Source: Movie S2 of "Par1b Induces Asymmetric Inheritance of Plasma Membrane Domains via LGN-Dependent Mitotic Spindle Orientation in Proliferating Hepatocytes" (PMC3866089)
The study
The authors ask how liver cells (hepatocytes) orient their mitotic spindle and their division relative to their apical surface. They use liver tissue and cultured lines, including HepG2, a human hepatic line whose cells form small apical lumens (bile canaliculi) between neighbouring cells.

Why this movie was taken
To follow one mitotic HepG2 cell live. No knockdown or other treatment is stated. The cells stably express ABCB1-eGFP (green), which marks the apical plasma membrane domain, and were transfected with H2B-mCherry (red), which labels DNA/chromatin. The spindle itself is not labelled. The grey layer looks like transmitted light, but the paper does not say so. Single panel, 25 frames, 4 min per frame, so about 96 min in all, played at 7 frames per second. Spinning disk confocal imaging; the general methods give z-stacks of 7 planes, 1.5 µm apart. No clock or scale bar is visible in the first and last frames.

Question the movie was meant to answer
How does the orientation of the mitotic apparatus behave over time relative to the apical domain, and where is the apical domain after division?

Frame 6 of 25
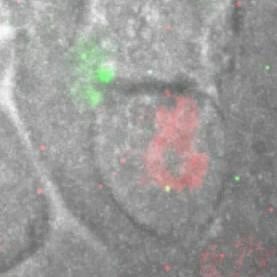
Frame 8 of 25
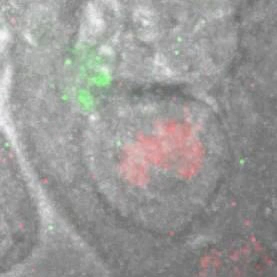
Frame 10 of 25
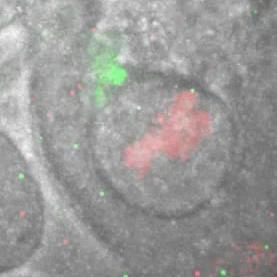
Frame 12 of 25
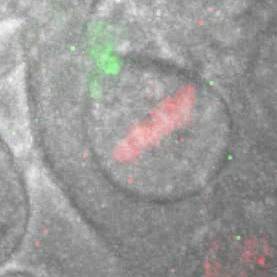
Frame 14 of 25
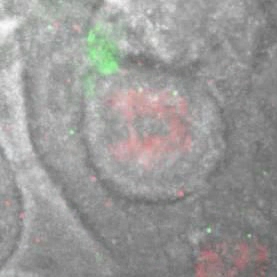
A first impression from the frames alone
Late plate turn of about 30° moves the axis off the apical focus just before anaphase. Seen: the chromosome mass lies steeply at frame 6 and obliquely at frames 9-12, with a brief steepening at frame 11. It is much flatter at frame 13, and the bands at frame 14 separate along the new direction. The inferred axis passes through the ABCB1 focus at frame 12 and then turns toward the neighbour border. The largest late turn therefore comes after the plate is aligned, when a spindle might be expected to be locked. Inference: the focus may be only a point passed during rotation, or forces may change near anaphase onset. In human cells NuMA and dynein gain cortical recruitment at anaphase, which could shift the balance. The broad plate at frame 13 also allows a tilt in depth.

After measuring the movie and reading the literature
Spindle turns late, then divides beside apical domain
In one dividing liver-derived cell the inferred division axis first pointed at the apical (bile-side) spot, then swung about 30 degrees aside around the end of metaphase and kept that direction; the authors' own supplementary graph shows the same swing, and the movie skips at least one frame in the middle of it.

The decisive tests, pole tracking in 3D and complete time points, cannot be run: poles are unlabelled, the file is 2D and a time point is missing. What follows rests on one HepG2 cell (1 of 1).

The turn is real. The plate normal is 123, 130, 141 and 131 deg in frames 9-12 and 100 deg in frame 13, with bootstrap SDs of 2-4 deg. Relative to the apical centroid it runs -10, -7, +11, +2, then -25 deg. The line joining the separating chromosome sets then holds at 98-104 deg through frame 20. Surroundings rotate by at most 1 deg and the rim annulus by 0, while an applied 20 deg rotation is recovered. Inner cytoplasm gave no usable answer.

Depth tilt was the main worry. Frame 13 is broader and shorter, but the plate is a thin bar before, and both sets are thin bars after. Tilt can distort frame 13; it cannot easily produce the net change.

The suddenness does not hold. Figure S2D's '48 min' still has a plate near 25 deg and speckles unlike frames 12 and 13, while the stills on either side match frames 11 and 13. Stated intervals also conflict: 4, 16 and about 3 min. No speed should be quoted.

The paper already plots this cell in Figure S2E: +12, about -9, a jump to +14-17 in metaphase, 20 at the first anaphase point, a peak near 31, then 18-25. My series has the same shape with the sign flipped, though my offset falls below the plotted telophase values as the apical direction shifts. About half of the plotted turn comes 9-12 min before anaphase and half straddles anaphase onset. So 'just before anaphase' is only partly right, and an anaphase force change is neither shown nor excluded. The text says 'fixed early' and the movie legend 'without significant spindle rotation'; the graph sits badly with both.

Other cells give little support: 1 of 3 usable cells turns, by about 16 deg in metaphase, and 2 of 3 do not, at 10-15 min sampling. S9 appears to repeat an S4 cell.

Rotation of metaphase plates before anaphase is known in stem-cell colonies, Xenopus epithelium and fly wing disc. A final angle of about 25 deg lies in the paper's commonest class and fits its apicolateral target. I read this as ordinary spindle settling in one cell, plotted but understated by the authors. The cause is untested.

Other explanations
1) Depth tilt of the plate, no real axis turn: about 8%. For: frame 13 is broader and shorter. Against: thin bars in frames 12 and 15-16 and a set line of 98-104 deg in frames 14-20. The broadening needs only about 15 deg of tilt by simple disc geometry (inference), or sisters starting to part. No 3D test possible.

2) Stage or whole-cell rotation: about 3%. Against: 0 to +/-1 deg for surroundings and 0 deg for the rim annulus, with an applied 20 deg recovered. The annulus includes some surround, and rotation of inner cytoplasm together with the spindle is not excluded.

3) Long-axis alignment as the cause: about 10%. Against: frames 12-15 give a cell long axis of 140-147 deg, ratio 1.15-1.17, so the spindle turned away from it. Weak, since the outline fit failed in frames 9 and 11.

4) Force change at anaphase onset (NuMA/dynein), the first reader's idea: about 20% as a contributor. For: cortical NuMA becomes LGN-independent at anaphase (review), and roughly half the plotted turn straddles anaphase onset. Against: the other half comes in metaphase. No force marker is imaged, so it is untested.

5) Missing frames exaggerate the suddenness: about 90% as to speed; this does not remove the rotation. Rivals 3-5 are compatible with the main reading.

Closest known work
Nearest: PMC3866089 (source, opened). Same cell, same angle plotted in Fig S2E. Left as new: only that wording and movie understate the plotted turn, and that the movie lacks a time point shown in the figure.

PMC8349555 (opened): mouse ES cell colonies. Metaphase plates rotate extensively; rotation falls in the last 10-15 min before anaphase inside colonies but not at the periphery. Same: late plate rotation. Differs: no hepatic polarity.

PMC5839792 (opened): Xenopus embryonic epithelium. Spindles rotate after reaching metaphase, then oscillate before anaphase. Differs: rotation is toward the cell's long axis; no lumen.

PMC4958339 (opened): fly wing disc spindle angles vary widely and do not predict division until anaphase.

PMC6959978 (opened): mouse epidermis, correction in telophase, later than here.

PMC4169663 (opened): review of anaphase NuMA/dynein; mechanistic lead only.

PMC6240335 and PMC6037482: search abstract only; cortical NuMA/dynein pulling in human cells.

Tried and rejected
Single-object fits from frame 14 on were dropped because two sets are present; the set line was used. Frames 1-8 were not treated as spindle axis. Cell-outline fits failed in frames 9 and 11. Inner-cytoplasm registration gave +24 deg at frames 12-13, -8 and -12 at the neighbouring steps, all with barely better correlation than 0 deg; treated as uninformative, not as support. Registration at coarse 5 deg steps was redone at 1 deg with a positive control. The asymmetric Par1b-MDCK cell could not be scored because the plate merged with other blobs; the control MDCK cell was not measured. S9 was at first counted as a separate cell; it appears to be the S4 right-hand cell, so the count was narrowed. S3 has no DNA label.

